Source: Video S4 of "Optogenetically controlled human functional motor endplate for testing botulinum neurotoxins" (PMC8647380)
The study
The authors grow motor neurons derived from human induced pluripotent stem cells on top of immortalized human skeletal muscle cells in 96-well plates, to build an in vitro nerve-muscle model for testing botulinum neurotoxins.

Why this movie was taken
It is part of a drug test on the coculture at day 15. Recordings were made before (basal) and after adding tetrodotoxin (TTX, 5 µM), a blocker of voltage-dependent sodium channels; the paper gives 30 min after treatment. The image is a single greyscale view, apparently transmitted light with no fluorescent marker. A red arrowhead is drawn on it; its meaning is not stated. The first and last frames look different in framing, and whether they show the same field is unsure. Original recordings were 1 min at 300 ms intervals, at 37 °C; the movie's playback timing and scale are not given.

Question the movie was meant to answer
What movement, if any, do the myotubes show in the basal recording and in the recording with TTX?

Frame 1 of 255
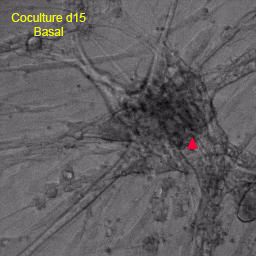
By day 15, human iPSC-derived motor neurons have been living on immortalized human skeletal muscle cells, many of which should have fused into long, multinucleate myotubes. Here the cells have gathered into a thick, dark clump, probably clustered motor neuron cell bodies over muscle. Straight, taut cables fan out from it: the broad ones look like myotubes and the finest like neurites, but without a marker, neurite bundles and thin myotubes cannot be reliably told apart. Their tautness suggests that cells are pulling on shared attachments, so one shortening fibre could tug the whole clump.

In a working nerve-muscle pair, sodium channels carry the axon's action potential to its terminal, calcium entry releases acetylcholine, and nicotinic receptors depolarize the myotube. The myotube's own sodium channels then spread an action potential that triggers calcium release and actomyosin shortening. TTX blocks the neuronal channels and the adult muscle channel Nav1.4, though immature muscle also carries the more resistant Nav1.5. Lost twitching would therefore show dependence on sodium spikes without proving that nerve drives muscle.

The culture is now in its basal, drug-free state, structurally intact and densely connected. One still cannot reveal contraction; the arrowhead beside the clump possibly marks where to watch for it.

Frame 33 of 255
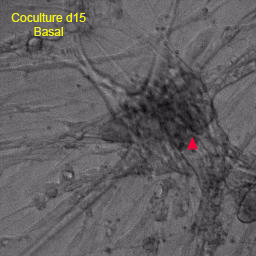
The basal muscle network is twitching repeatedly. Movements come early in this interval (frames 6-7, 9, 12 and 15), pause for about eleven frame steps, then resume as a run of four, every second frame step, ending with the one now in progress. Most last a single frame step and leave the tissue close to its starting arrangement. The clump is displaced by about 1 to 2.5% of its own width, and the cables blur or shift with it. Rounded cells lying on the dish nearby keep their places, so stage drift cannot explain this.

Quick onset and near-complete recovery fit myotube twitches: calcium released from the sarcoplasmic reticulum drives actomyosin shortening, then its re-uptake allows relaxation. Most pulls, including this one, carry the clump away from the fork toward the thick bundle on its far side. Those at frames 7 and 15 go the opposite way, and at frames 6-7 one direction follows the other within a step. At least two groups of fibres therefore probably pull on the clump from different sides, with some rebound also possible, and much of the clump may be a passive load. Bursts separated by a pause could reflect patterned motor neuron firing, but spontaneous muscle spikes would look the same.

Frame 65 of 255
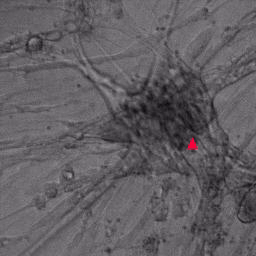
The muscle network twitches again and again in this interval, and one of these pulls moves the clump farther than any before it. At frame 36 the clump is dragged by about 3% of its width toward the thick bundle on its far side, the fork and the cable next to it follow, and the long straight cable blurs. Smaller twitches follow within a few frame steps (38, 42), then weak ones (about 50, 58 and 60), and finally a growing pair (63, and the one now in progress). Nearby rounded cells stay put throughout.

Between pulls the tissue returns to almost the same geometry, usually within one frame step. Calcium re-uptake probably frees the actomyosin and stretched attachments spring back, without lasting contracture or detachment. Twitch size varies several-fold from that one resting arrangement, so the number of myotubes shortening together probably differs from event to event, although a change in pulling direction would also alter it. Such clustering fits intermittent bursts of action potentials, from motor neurons or from the myotubes themselves.

The basal label has disappeared, but the field is continuous and the movement persists, so nothing indicates that the TTX recording has begun.

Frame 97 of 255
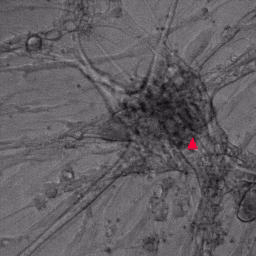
The muscle network recovers within one frame step and then twitches at wider spacing, with clear movements at about frames 76, 82-83 and 91. The first is weak, the next moves the clump by about 1.5% of its width over two frame steps, and the last by more than 2%, with a faint after-movement. Each pull carries the clump, the fork and the cable next to it toward the thick bundle on the clump's far side, while the rounded cells on the dish stay put. By the end of the interval the tissue is back at rest.

Between twitches lie quiet stretches of up to about ten frame steps. In these the myotubes are probably near resting potential, with calcium back in the sarcoplasmic reticulum and too little in the cytosol to drive cross-bridge cycling. The cables remain straight, which fits passive elasticity and standing tension in their attachments. The slower rhythm may reflect longer gaps in motor neuron firing or in the muscle's own pacemaking. The same direction of pull each time suggests that the same group of fibres is being recruited. The field is unchanged, so these pauses should not be credited to TTX.

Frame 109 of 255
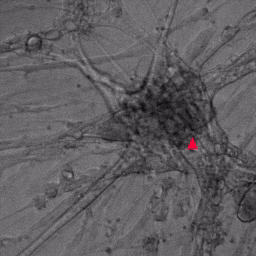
The muscle network fires a close pair of twitches (frames 101-102 and 104), then rests. The first builds over two frame steps, the tissue relaxes for one step, and the second repeats almost the same displacement. Each moves the clump by a little over 2% of its width toward the thick bundle on its far side, and the fork, the cable next to it and the long straight cable shift or blur with it. The rounded cells on the dish do not move.

Two pulls of equal size and direction so close together suggest that the same myotubes were triggered twice, by paired motor neuron spikes or by the muscle's own repeated firing. Because the tissue relaxes between them, the twitches do not fuse, so calcium re-uptake keeps pace with this rate of activation. Full strength on the second pull also shows no obvious fatigue or depression of transmission at this spacing. The movement does not reveal whether a motor neuron or the muscle itself started it. The field is unchanged, with no sign yet of the TTX recording.

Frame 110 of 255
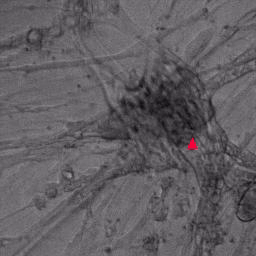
The muscle network fires a strong, widespread twitch within a single frame step, and this one pulls the opposite way from most others. The clump is drawn toward the fork, while the fork and the cable next to it are themselves drawn away from the clump, toward the round cell and cell cluster beyond. That round cell moves farthest, by about 4% of the clump's width, the clump by under 3%, and the thick bundle on its far side by only about 1%. All the moving tissue blurs, and the long straight cable loses its crisp edges. Rounded cells on the dish and a long straight strand crossing behind the fork hold still, which rules out stage movement.

Such a gradient suggests that the shortening fibres lie on the side of the cell cluster beyond the fork, with the clump dragged along as a load. The early reversed pull at frame 7 had much the same direction and strength, and the pull at frame 36 moved the clump at least as far the other way, so this looks like the return of a second motor group rather than a new peak of activity. The speed suggests spike-triggered calcium release in one powerful myotube or several firing nearly together. A shared motor neuron volley could synchronize them, but mechanical coupling could spread one fibre's pull just as far.

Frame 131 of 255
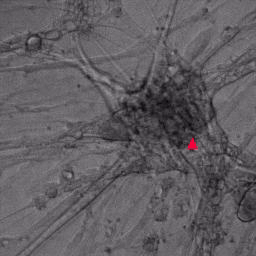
The muscle network relaxes from its reversed pull in a single frame step, but not quite completely, and it twitches once more before resting (frame 123). After frame 110 the clump, the fork and the long straight cable regain crisp edges, yet the clump and the fork stay offset in the direction of that pull by roughly a fifth of its size, and the long straight cable keeps an offset too. The offset lasts about twelve frame steps. The next twitch draws the tissue the usual way, toward the thick bundle, and one step later most of the offset is gone.

Such a short main pull fits one muscle action potential or a brief burst rather than sustained firing, which would fuse twitches into a held contraction. SERCA pumps probably return calcium to the sarcoplasmic reticulum, cross-bridges detach, and the stretched attachments recoil. The small held offset could be low residual tone in the fibres that shortened. It could also be tissue that settled slightly out of place until an opposing pull reset it; the timing of the reset favours neither clearly.

The pause of about twelve frame steps, the longest so far, occurs in the same field with no sign of TTX, so silence of this length is part of the basal rhythm.

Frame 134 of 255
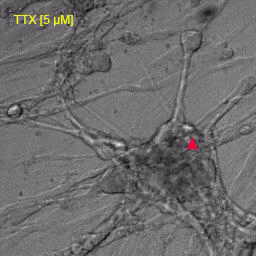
The muscle network gives one last basal twitch at frame 132: the clump shifts by about 2% of its width toward the thick bundle, the cables blur with it, and everything is back in place one frame step later while nearby rounded cells hold still. This is an ordinary twitch in size and direction, so the rhythm is still running when the basal recording ends. The movie then cuts to the culture in 5 µM TTX, whose label settles the drug's identity.

The fork, the round cell beyond it, the dark web on the clump's flank and the strand behind the fork all recur in the same arrangement, so this is very probably the same clump, reframed and at a different focus. Their spacing has changed a little and the long straight cable looks lumpier, which could reflect slow remodelling, handling or focus, and cannot be assigned to TTX. The tissue in view remains attached and extended.

At this dose TTX should silence neuronal sodium channels and Nav1.4, and probably block much of the less sensitive Nav1.5. Calcium stores and actomyosin are not its targets, so muscle would probably stay contractile but lack its trigger. One treated frame cannot show whether twitching has stopped.

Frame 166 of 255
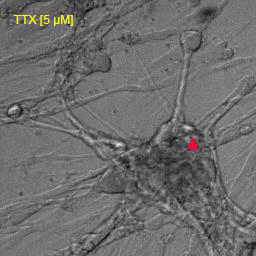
The muscle network shows no twitch in any frame of this stretch of the TTX recording. The clump, the fork beside it and the bulb-ended cable keep their positions and crisp edges throughout, and nothing moves by more than about a twentieth of the largest basal displacement. In the basal recording, these same kinds of structures repeatedly shifted or blurred together. The silence has already lasted more than twice the longest basal pause, which was about twelve frame steps.

This stillness fits sodium channel block. Without spikes, motor axons should not drive evoked acetylcholine release, and myotubes should lack the action potential that triggers calcium release. Any remaining spontaneous, spike-independent release of acetylcholine would probably be too small to move the tissue. The cables stay straight and attached, so the silence does not come from visible collapse or detachment, and their straightness probably reflects passive elasticity and cytoskeletal tension that need no spikes.

The silence cannot separate block of the nerve from block of the muscle itself, nor exclude an activity already lost before this recording began.

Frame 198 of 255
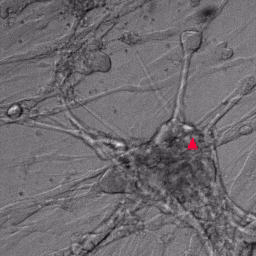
The muscle network stays quiet under TTX. The clump, the fork beside it and the bulb-ended cable keep their positions and edges in every frame, and the small cell cluster beyond the fork changes only in fine texture, within image noise. Together with the preceding stretch, this silence is now about five times the longest basal pause. A basal stretch of this length held around a dozen twitches, so suppression is far more likely than a chance gap.

Sustained silence fits myotubes that remain polarized but lack a trigger: without sodium spikes, calcium probably stays in the sarcoplasmic reticulum and cross-bridges remain mostly detached. The unchanged length of the cables argues against contracture, and their intact attachments argue against visible cell damage. An injury that leaves shape intact, or a natural run-down of activity, cannot be excluded without washout. Nor does stillness show whether TTX acted on axons, muscle or both.

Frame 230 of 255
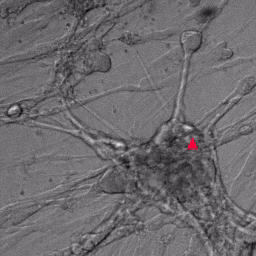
The muscle network remains still under TTX. The clump, the fork beside it, the bulb-ended cable and the round cell beyond the fork hold their positions and edges in every frame. A loose particle drifts slightly over the dish, so the recording is live and the stillness belongs to the tissue. The silence now spans about eight times the longest basal pause, far beyond the gaps in the basal rhythm.

The persistence suggests that neither any Nav1.5 left unblocked nor spontaneous calcium release from internal stores can move this tissue detectably on its own. Cav1.1, the muscle's voltage sensor, probably stays at rest because nothing depolarizes the membrane enough to open the ryanodine receptors. A muscle spike is not always needed for this: isolated zebrafish muscle fibres still raise calcium to applied acetylcholine in TTX (PMC12021243). If human myotubes could do the same, the silence would mean chiefly that nerve terminals have stopped releasing enough acetylcholine, but that is a guess here. Weak local calcium events could continue unseen, and whether nerve or muscle spikes drove the basal twitches remains open.

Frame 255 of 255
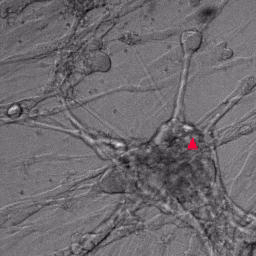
The muscle network stays still to the end of the TTX recording. The clump, the fork, the bulb-ended cable and the thin cables running out over the dish keep their positions and edges, with only flicker in fine texture. The quiet treated stretch is about ten times the longest basal pause and nearly as long as the whole basal recording, which held about two dozen twitches, if both play at the same speed.

The movie therefore supports a basal rhythm of frequent, irregular twitches that depends on TTX-sensitive sodium spikes. The myotubes keep their length and attachments, so they have probably lost the trigger for calcium release rather than the machinery to shorten, though nothing here tests that directly. Washout would show whether the block is reversible. Blocking nicotinic receptors is the better test of whether motor neurons drive the twitches, because it leaves the muscle's own spikes intact. In the companion movie the twitches also stop in 150 µM tubocurarine, which points to nerve-released acetylcholine as the usual trigger.

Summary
Motor neurons derived from human iPSCs can trigger twitching by releasing acetylcholine onto myotubes. Muscle spikes then drive calcium release and actomyosin shortening. Immature myotubes may also fire unaided.

In the basal recording (frames 1 to 133), myotubes and probable neurites form cables that pull on a shared clump about two dozen times. Most twitches last one frame step, move the clump by up to about 3% of its width, and are separated by pauses of no more than about twelve frame steps. They cluster: early (frames 6 to 15), in a dense run (27 to 42), then more loosely to the last one at frame 132. Most pull the clump toward the thick bundle on its far side from the fork; frame 36 moves it farthest. A few, clearest at frames 7 and 110, pull it and the fork the other way, toward a cell cluster beyond the fork.

From frame 134, in 5 µM TTX, no frame through 255 shows a twitch. The cables in view remain extended and attached, so the tissue has not visibly collapsed. TTX has probably removed the sodium spikes that trigger contraction. Real times are uncertain because the playback rate is unknown; if every frame were one 300 ms recording step, the basal rate would be about 0.6 per second.

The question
The myotube network twitches often and irregularly in the basal recording and not at all in TTX. Frames 7, 15, 33, 36, 65, 91, 102, 104, 110, 123 and 132 show pulling, while nearby rounded cells stay still; frames 97 and 109 show rest. The treated tissue holds its position in every frame, within about a twentieth of the largest basal displacement, for about ten times the longest basal pause.

The movie answers clearly that visible movement differs, but only partly that TTX caused the loss. The field is very probably the same but reframed and refocused, and there is no vehicle control or washout. It does not show which cables shorten, or whether nerve or muscle spikes start the twitches. The companion movie, where 150 µM tubocurarine also stops twitching, and the study's report that muscle cultured alone does not contract, favour motor neurons as the trigger. In other human nerve-muscle cocultures nicotinic blockers also inhibit contraction, though not completely in every culture (PMC7909653).

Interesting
1. The clump is pulled in two opposite directions. In the common twitches it moves far more than the round cell beyond the fork, while at frame 110 that cell moves most and the thick bundle least. Two groups of fibres on opposite sides, perhaps with separate nerve input, would explain this. The directions are fairly certain, the cause is not. Calcium imaging of individual myotubes with displacement tracking would test it.

2. After the reversed pull at frame 110 the tissue keeps roughly a fifth of the displacement for about twelve frame steps, and most of it vanishes with the next, opposite twitch. Residual tone in the shortened fibres could do this, as could tissue that settles out of place until it is pulled back. I am moderately confident of the offset. Calcium imaging during the hold would separate tone from passive slack.

3. The long straight cable is smooth in the basal recording but its counterpart is lumpy at 134 and unchanged to 255. This could mean local swelling, early fibre damage or attached debris before the recording began, although focus or a mismatched cable could explain it. My confidence is low. Following registered fields with vehicle controls, a membrane dye and a viability dye would test it.

